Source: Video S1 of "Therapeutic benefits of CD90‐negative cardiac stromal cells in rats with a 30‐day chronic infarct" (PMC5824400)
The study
The authors grow cardiac stromal cells (CSCs) out of rat heart tissue explants, sort them magnetically into CD90-positive and CD90-negative fractions, and compare the fractions in culture assays and after injection into infarcted rat hearts.

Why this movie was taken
It belongs to the cardiomyocyte assay. Neonatal rat cardiomyocytes (NRCMs) were plated on fibronectin-coated chamber slides in 2% serum medium for 3 days, then cultured with IMDM medium conditioned by CSCs. In this movie the medium comes from CD90-positive CSCs; a companion movie shows the CD90-negative condition. The caption and file order identify the condition; no label in the frames confirms it. Cell number and beating were evaluated by white-light microscopy. Single panel, no fluorescent marker described. The text says both "cocultured" and "conditioned media". Frame interval, real duration, time in conditioned medium at filming and scale are not stated; no clock or scale bar is visible in the first and last frames.

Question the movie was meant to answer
Do the cells in this culture contract, and if so where, how often and how strongly?

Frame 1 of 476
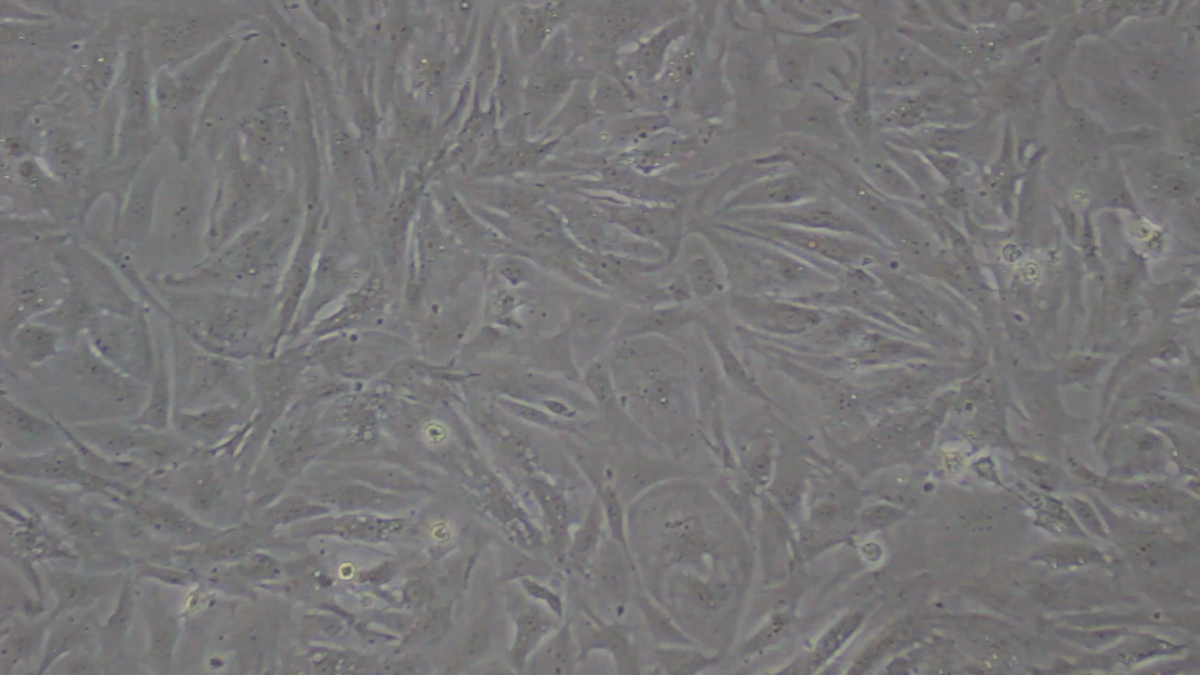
This culture is a nearly continuous sheet of cells from newborn rat heart, in which cardiomyocytes probably share the fibronectin with cardiac fibroblasts, the usual contaminant of such preparations. Neonatal cardiomyocytes can beat without a nerve or pacing. Their membrane depolarises spontaneously, calcium enters and releases more from the sarcoplasmic reticulum, and the sarcomeres shorten until calcium is pumped away. Gap junctions can pass the excitation on, so well-coupled cells beat together while isolated groups keep their own rhythm. Fibroblasts do not beat but can be tugged by neighbours that do. The experiment asks whether factors secreted by CD90-positive stromal cells leave this culture with working, coordinated myocytes.

At this moment most cells are flat, spread and in contact, so the layer is well attached. Spindle-shaped cells line up in arrays that converge on a few foci, as if the sheet is under tension there; sustained fibroblast traction or myocyte contraction could each produce that. A few rounded, refractile cells sit on or in the layer and may be dying, loosely attached or dividing. Phase-type contrast shows no resolved striations, so shape alone cannot identify myocytes, and a single frame cannot show beating. Rhythmic, reversible shortening in later frames would be the evidence.

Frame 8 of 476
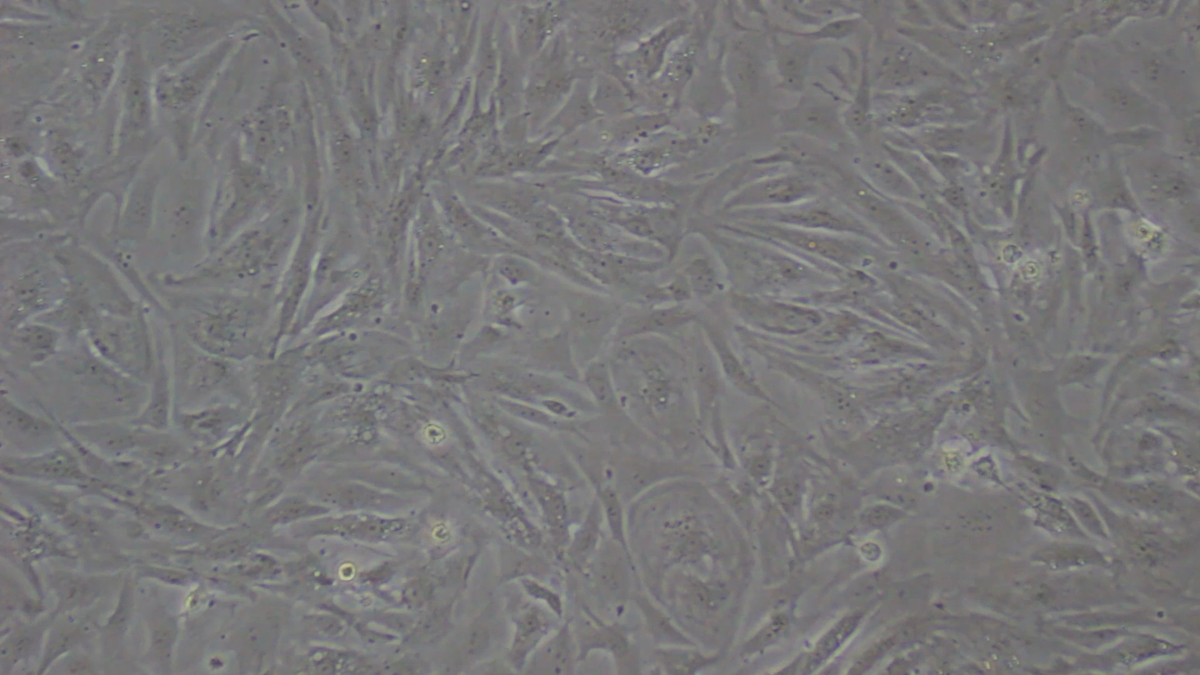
The sheet beats. It is still at rest through the first five frames, begins to move at frame 6, and by frame 8 has covered about nine-tenths of the shortening this beat reaches. Cells over much of the layer move, in different directions: spindle tips above the refractile cluster are drawn back toward their fan, and the arched cells beyond the thinly spread cell are pulled away from it. This patchwork of local pulls, with still cells between, marks myocytes shortening and tugging neighbours rather than the whole culture shifting. Calcium has probably just risen and engaged the sarcomeres.

Moving parts of the sheet reach half their excursion within about one frame of each other, with no clear wave, so the myocytes are probably electrically coupled, and the site that fired first is not resolved. In other murine cultures excitation travels at about 29 cm/s (PMC9541716), fast enough to cross a millimetre within a few milliseconds. The very large round cell, the rounded cell beside the thinly spread cell and the refractile cluster hardly move, so they are probably not contracting. The excursion is small, roughly one-hundredth of a spindle cell's length.

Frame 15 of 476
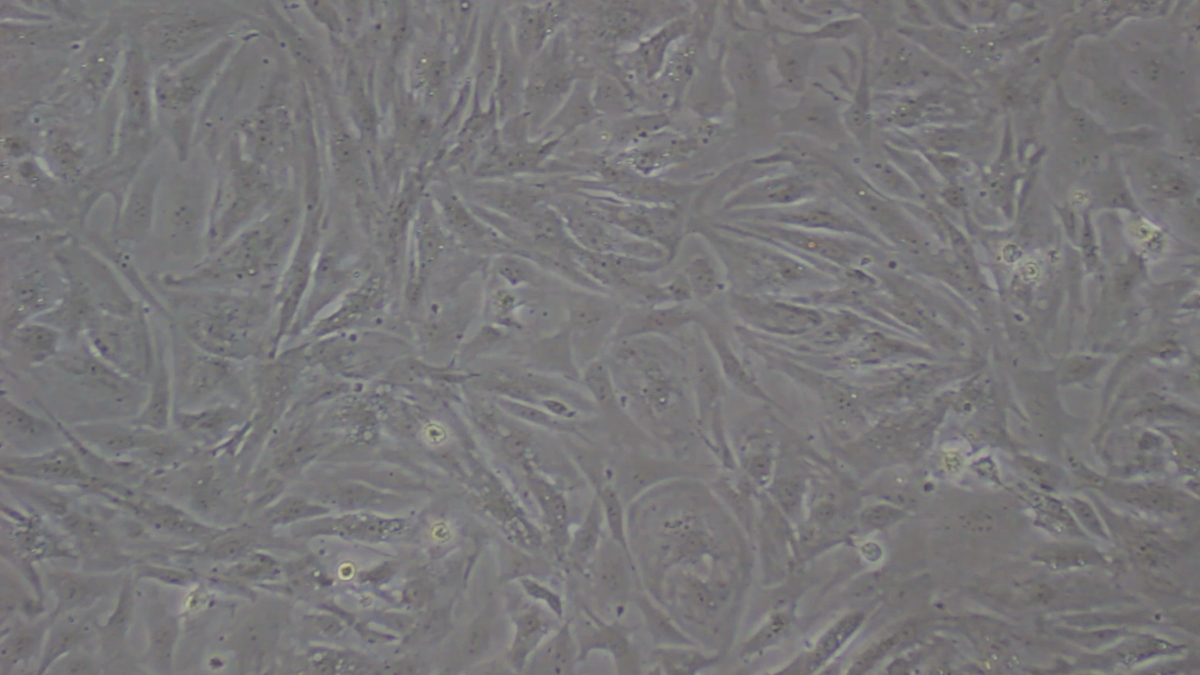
The beat peaks and starts to release. Shortening stays near its maximum from about frame 9 to frame 12, then falls to about six-tenths of it by frame 15. Spindle tips above the refractile cluster are held toward their fan and then let go, while the arched cells beyond the thinly spread cell are still pulled almost fully. Falling calcium, pumped back into the sarcoplasmic reticulum and out of the cell, would release the sarcomeres in this way, and stretched neighbours would help pull the myocytes back to length.

The very large round cell and the refractile cluster barely move, even at the peak. The thinly spread cell is pulled at its border while its central granules stay nearly still, as expected of a passive cell stretched between contracting neighbours, perhaps a fibroblast. The sheet therefore contains enough coupled myocytes to move much of the layer, interrupted by areas that do not contract.

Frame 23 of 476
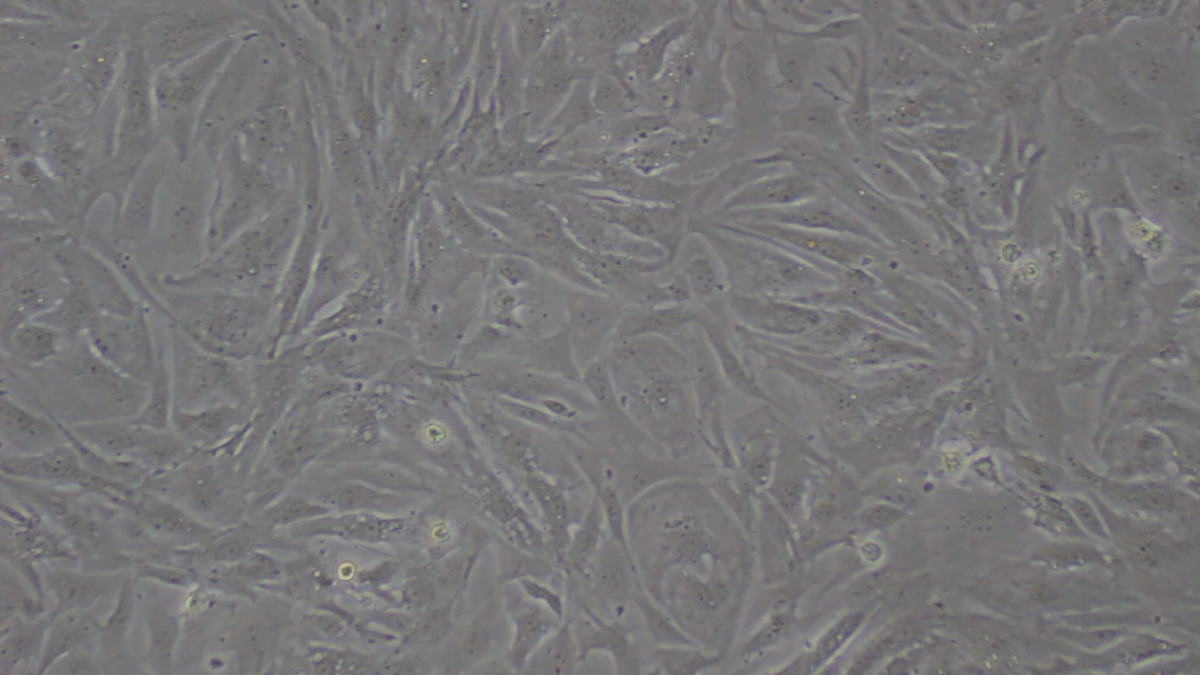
The sheet relaxes. Shortening falls from about six-tenths of the peak at frame 15 to under a fifth by frame 20, then more slowly to about one-seventh at frame 23, and the spindle tips slide back to nearly their resting positions. The fast phase probably follows calcium removal and cross-bridge detachment. The slow tail is more likely viscous recovery of cells and adhesions, or the last calcium leaving the myocytes.

Relaxation is less uniform than the upstroke: the arched cells beyond the thinly spread cell let go about one to two frames after most of the sheet. They may have a longer calcium transient or be held by stiffer neighbours. The beat lasts about 8.5 frames at half height, close to 0.3 seconds if playback is near real time at 30 frames per second. That is a plausible length for a neonatal myocyte twitch. No second beat starts in this interval.

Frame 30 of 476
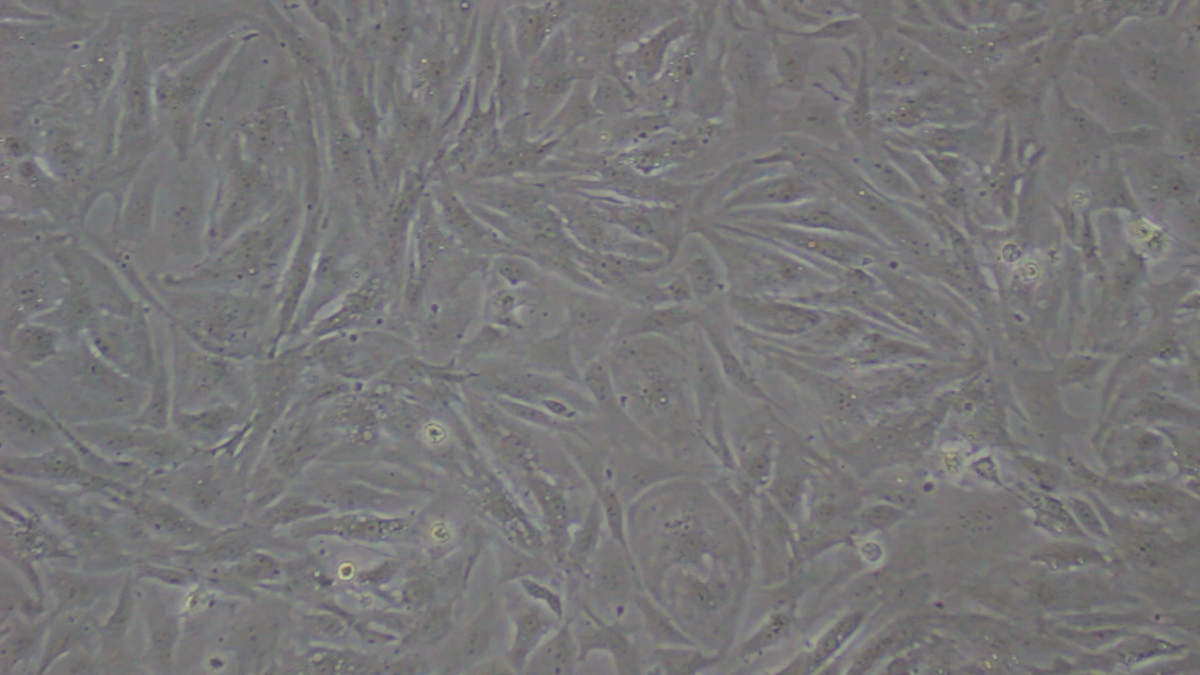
The sheet finishes its recovery and stays in diastole. The shortening left from the beat falls only from about one-seventh to one-tenth of its peak between frames 23 and 30, and no new twitch begins. The fanned spindle cells around the central focus are again almost where they lay before the beat. Calcium in the myocytes is therefore probably low, with no pacemaker depolarisation yet reaching threshold.

The fans keep their layout after the beat has gone, so the pull that shapes them does not depend on the twitch. Steady fibroblast traction, resting myocyte tone or simply earlier growth and alignment could each maintain it. If playback is near real time, about six-tenths of a second has passed since the peak, too short a pause to be unusual for neonatal rat myocytes.

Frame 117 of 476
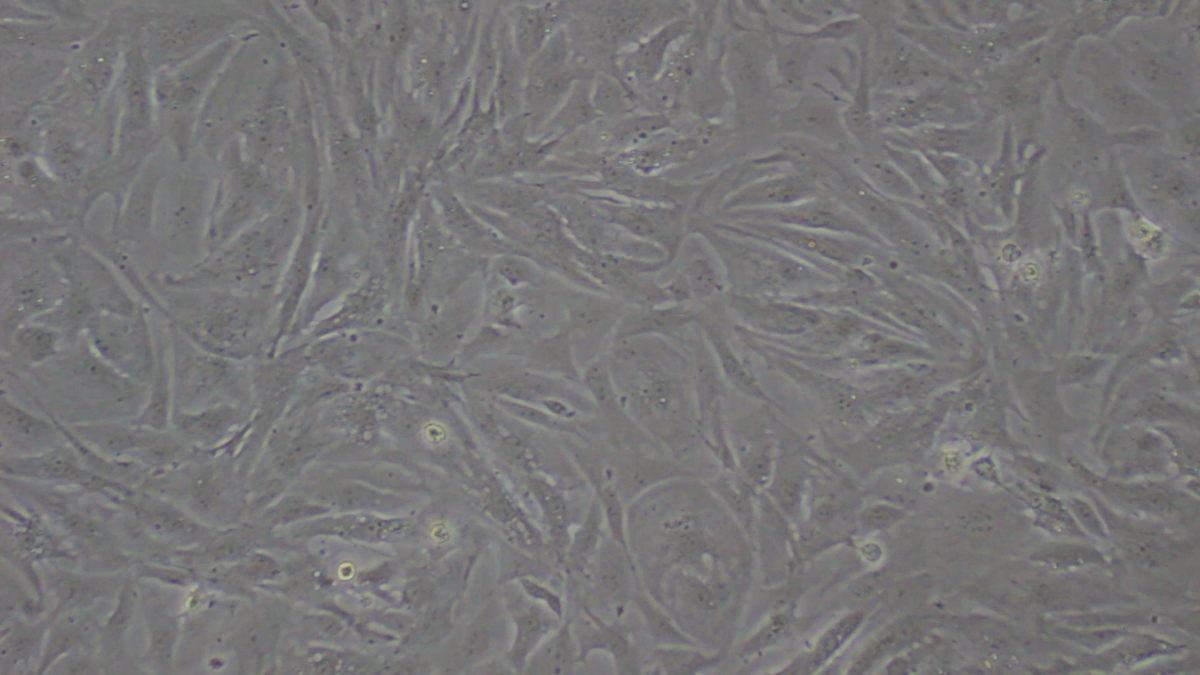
The sheet rests, and no second beat occurs anywhere between frames 30 and 117. The last of the beat's shortening fades: cells creep back along the directions in which they were pulled and pass their pre-beat positions by about frame 100. Such slow lengthening fits viscous recovery of cells and adhesions, or diastolic calcium and resting tone falling slowly during the pause.

The pause is already longer than many cultures would allow. If playback is near real time, it has lasted about 3.5 seconds since the peak. Other neonatal rat cultures can be faster, about 129 beats per minute in one study (PMC3440323), or slower, with a dominant rhythm near 0.3 Hz on fibronectin-coated gels in another (PMC5335656). These myocytes can clearly contract together, so what is missing now is probably the trigger, a spontaneous depolarisation reaching threshold, rather than the contractile machinery. Cell borders do not crawl or detach, which suits a short, near-real-time recording.

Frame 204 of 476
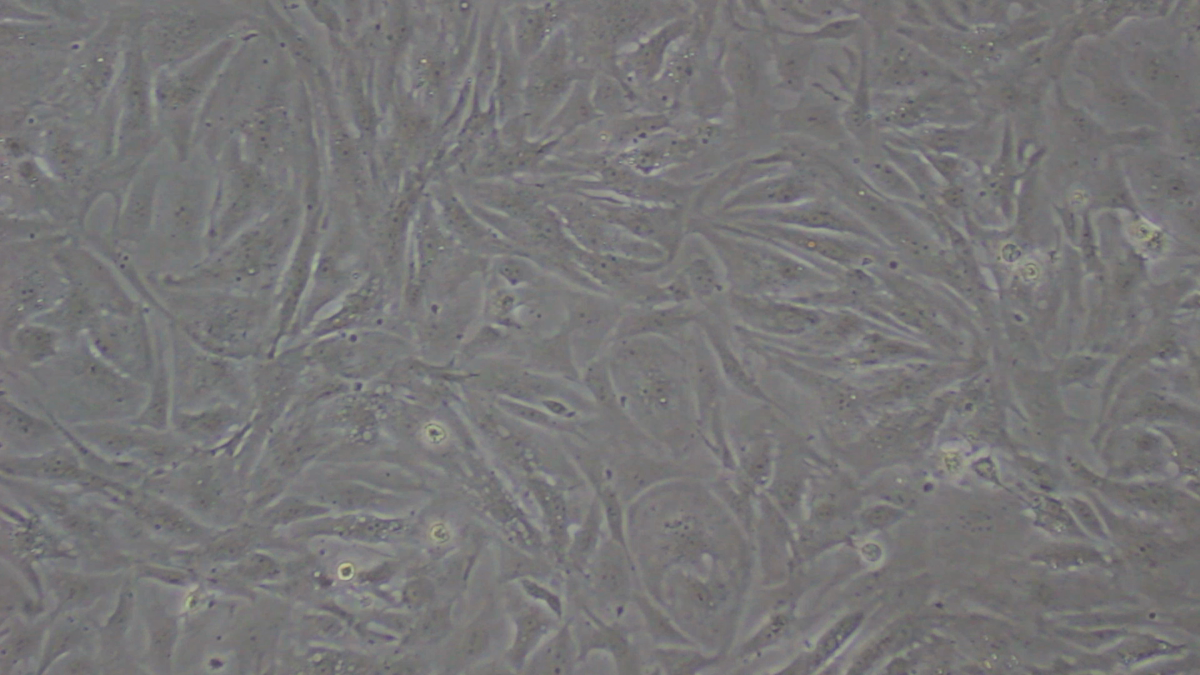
The sheet stays in diastole from frame 117 to frame 204, with no second layer-wide beat in any frame. The spindle cells, the refractile cluster and the rounded cell keep their places, apart from a very slow lengthening of the sheet along the directions of the earlier beat. The layer is therefore relaxing slightly rather than tightening, so it shows no contracture such as calcium-overloaded myocytes can develop in other cultures, and no loss of adhesion.

If playback is near real time, the pause is now a little over six seconds. In other work on neonatal rat monolayers, gaps over three seconds were counted as pauses and occurred in about 5 to 24% of samples depending on the substrate (PMC4452796), and a murine culture with an irregular rhythm had an isolated gap of about six seconds (PMC9541716). This interval is thus long but not unknown. A failing or very slow pacemaker site is the likeliest reason, although blocked conduction is also possible. Weak twitches confined to one or a few cells could still escape notice.

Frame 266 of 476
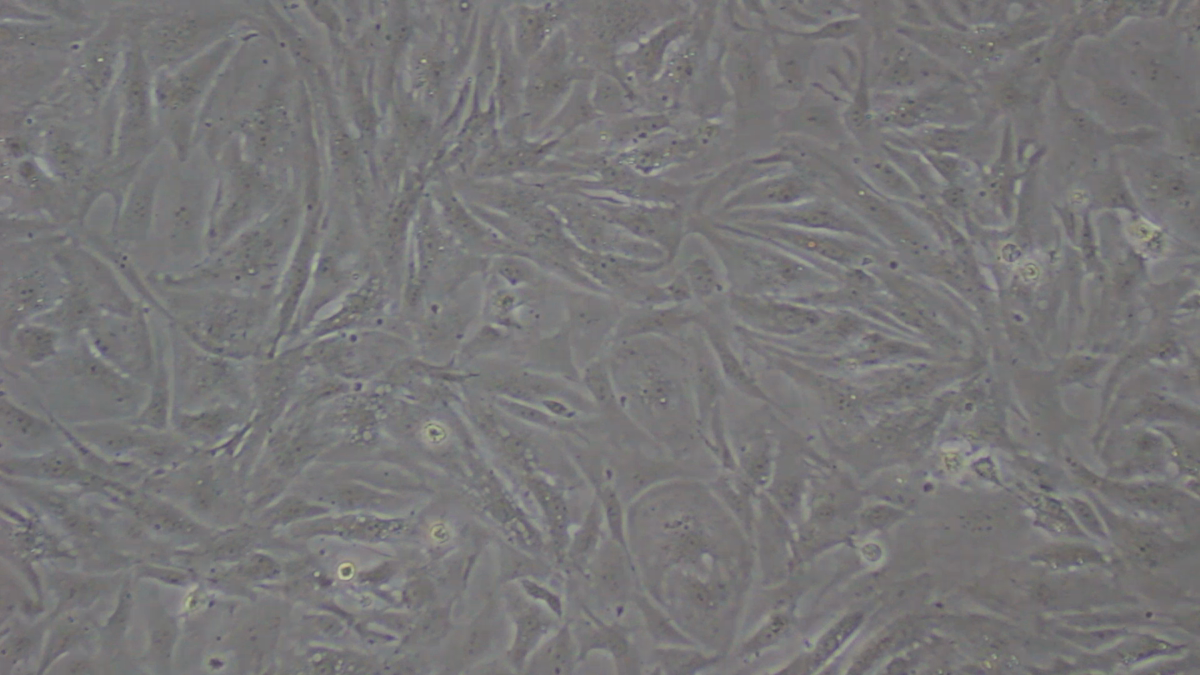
The sheet remains in diastole from frame 204 to frame 266, again with no layer-wide beat in any frame. The spindle cells drawn to their foci, the cells trailing from the refractile cluster and the loosely held rounded cell keep their spacing, and the slow lengthening continues almost imperceptibly.

If playback is near real time, more than eight seconds have passed since the beat peaked. A rhythm of one beat every three seconds would have produced at least two more beats by now, so even slow, regular beating at the strength seen earlier is excluded over this period. What remains is a very slow or irregular rhythm, a pacemaker site that has stopped, or activity limited to a few weak cells. A layer without working myocytes is no longer an option, because the same cells have already contracted together. Nothing here shows whether the CD90-positive medium causes the silence.

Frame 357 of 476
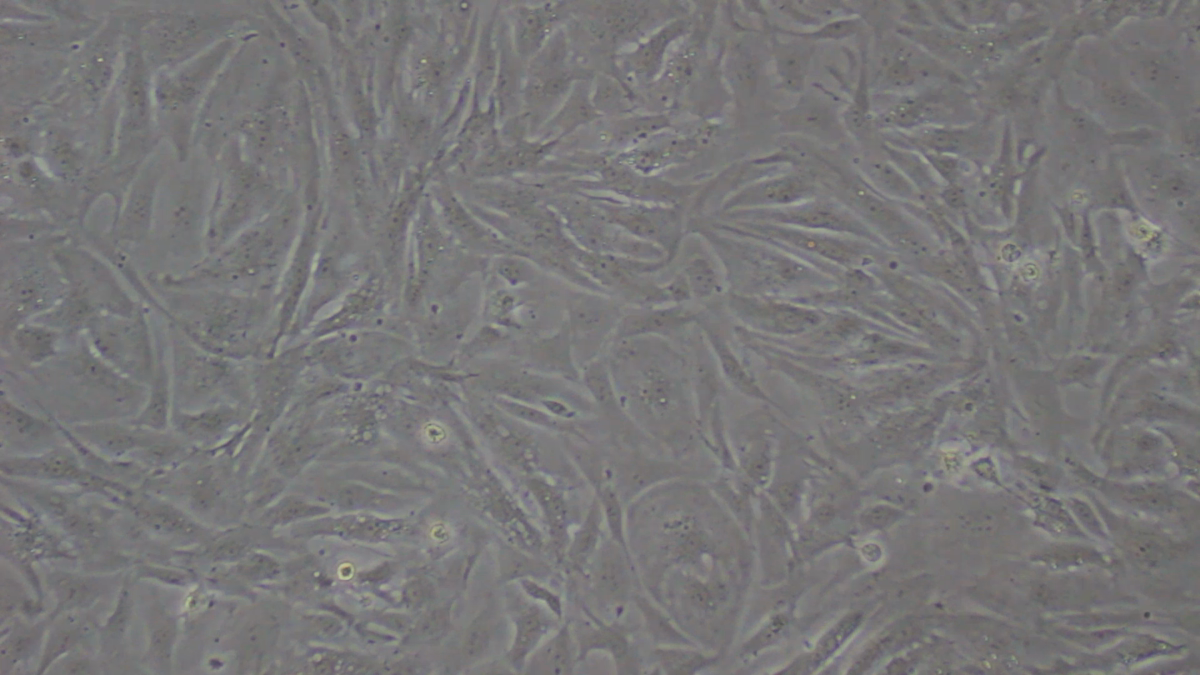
The sheet is still in diastole from frame 266 to frame 357, with no layer-wide twitch in any frame. The refractile cluster, the elongated cells trailing from it, the rounded cell and the fanned spindle tips keep their spacing, while the slow lengthening along the directions of the earlier beat continues and is becoming slower. By now the sheet lies slightly longer than before that beat, by about one-tenth of the beat's own excursion.

That small difference is informative. The cells may have entered the movie not fully relaxed, perhaps after an earlier beat, and be settling only during this long pause. A slow fall in resting calcium or viscous creep of the layer would both do this. If playback is near real time, the pause exceeds eleven seconds. Electrical or calcium activity too weak to shorten the cells could still be present, since this contrast reports only movement.

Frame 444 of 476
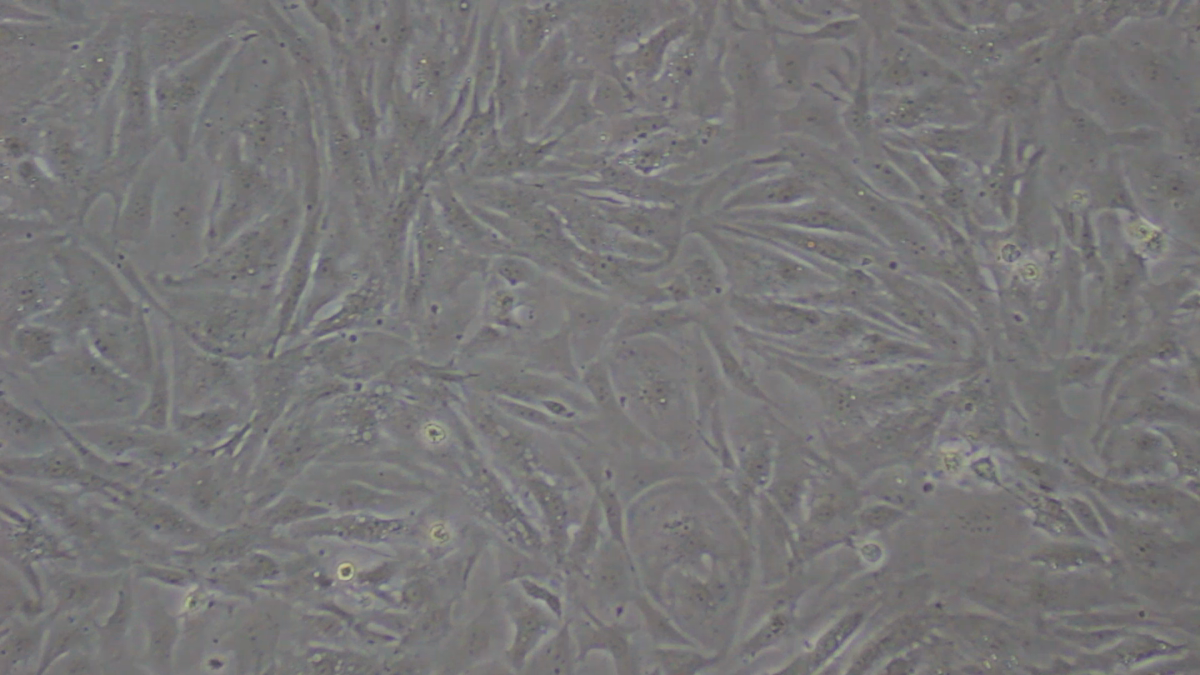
The sheet remains in diastole from frame 357 to frame 444, with no layer-wide beat in any frame. The fanned spindle cells, the refractile cluster, the rounded cell and the granules of the thinly spread cell keep their spacing, and the slow lengthening has nearly levelled off. The layer neither retracts nor loses contacts, so adhesion still holds its resting tension.

If playback is near real time, the pause has passed fourteen seconds. A rhythm of one beat every three, five or even ten seconds would have shown itself, so any continuing rhythm of the earlier strength must be slower than that or have stopped. A spontaneous pacemaker that rarely reaches threshold fits well, as does a culture whose early beat was triggered by an unseen disturbance. A few weak cells twitching alone could still be missed. Stillness cannot choose among these or show what the conditioned medium did.

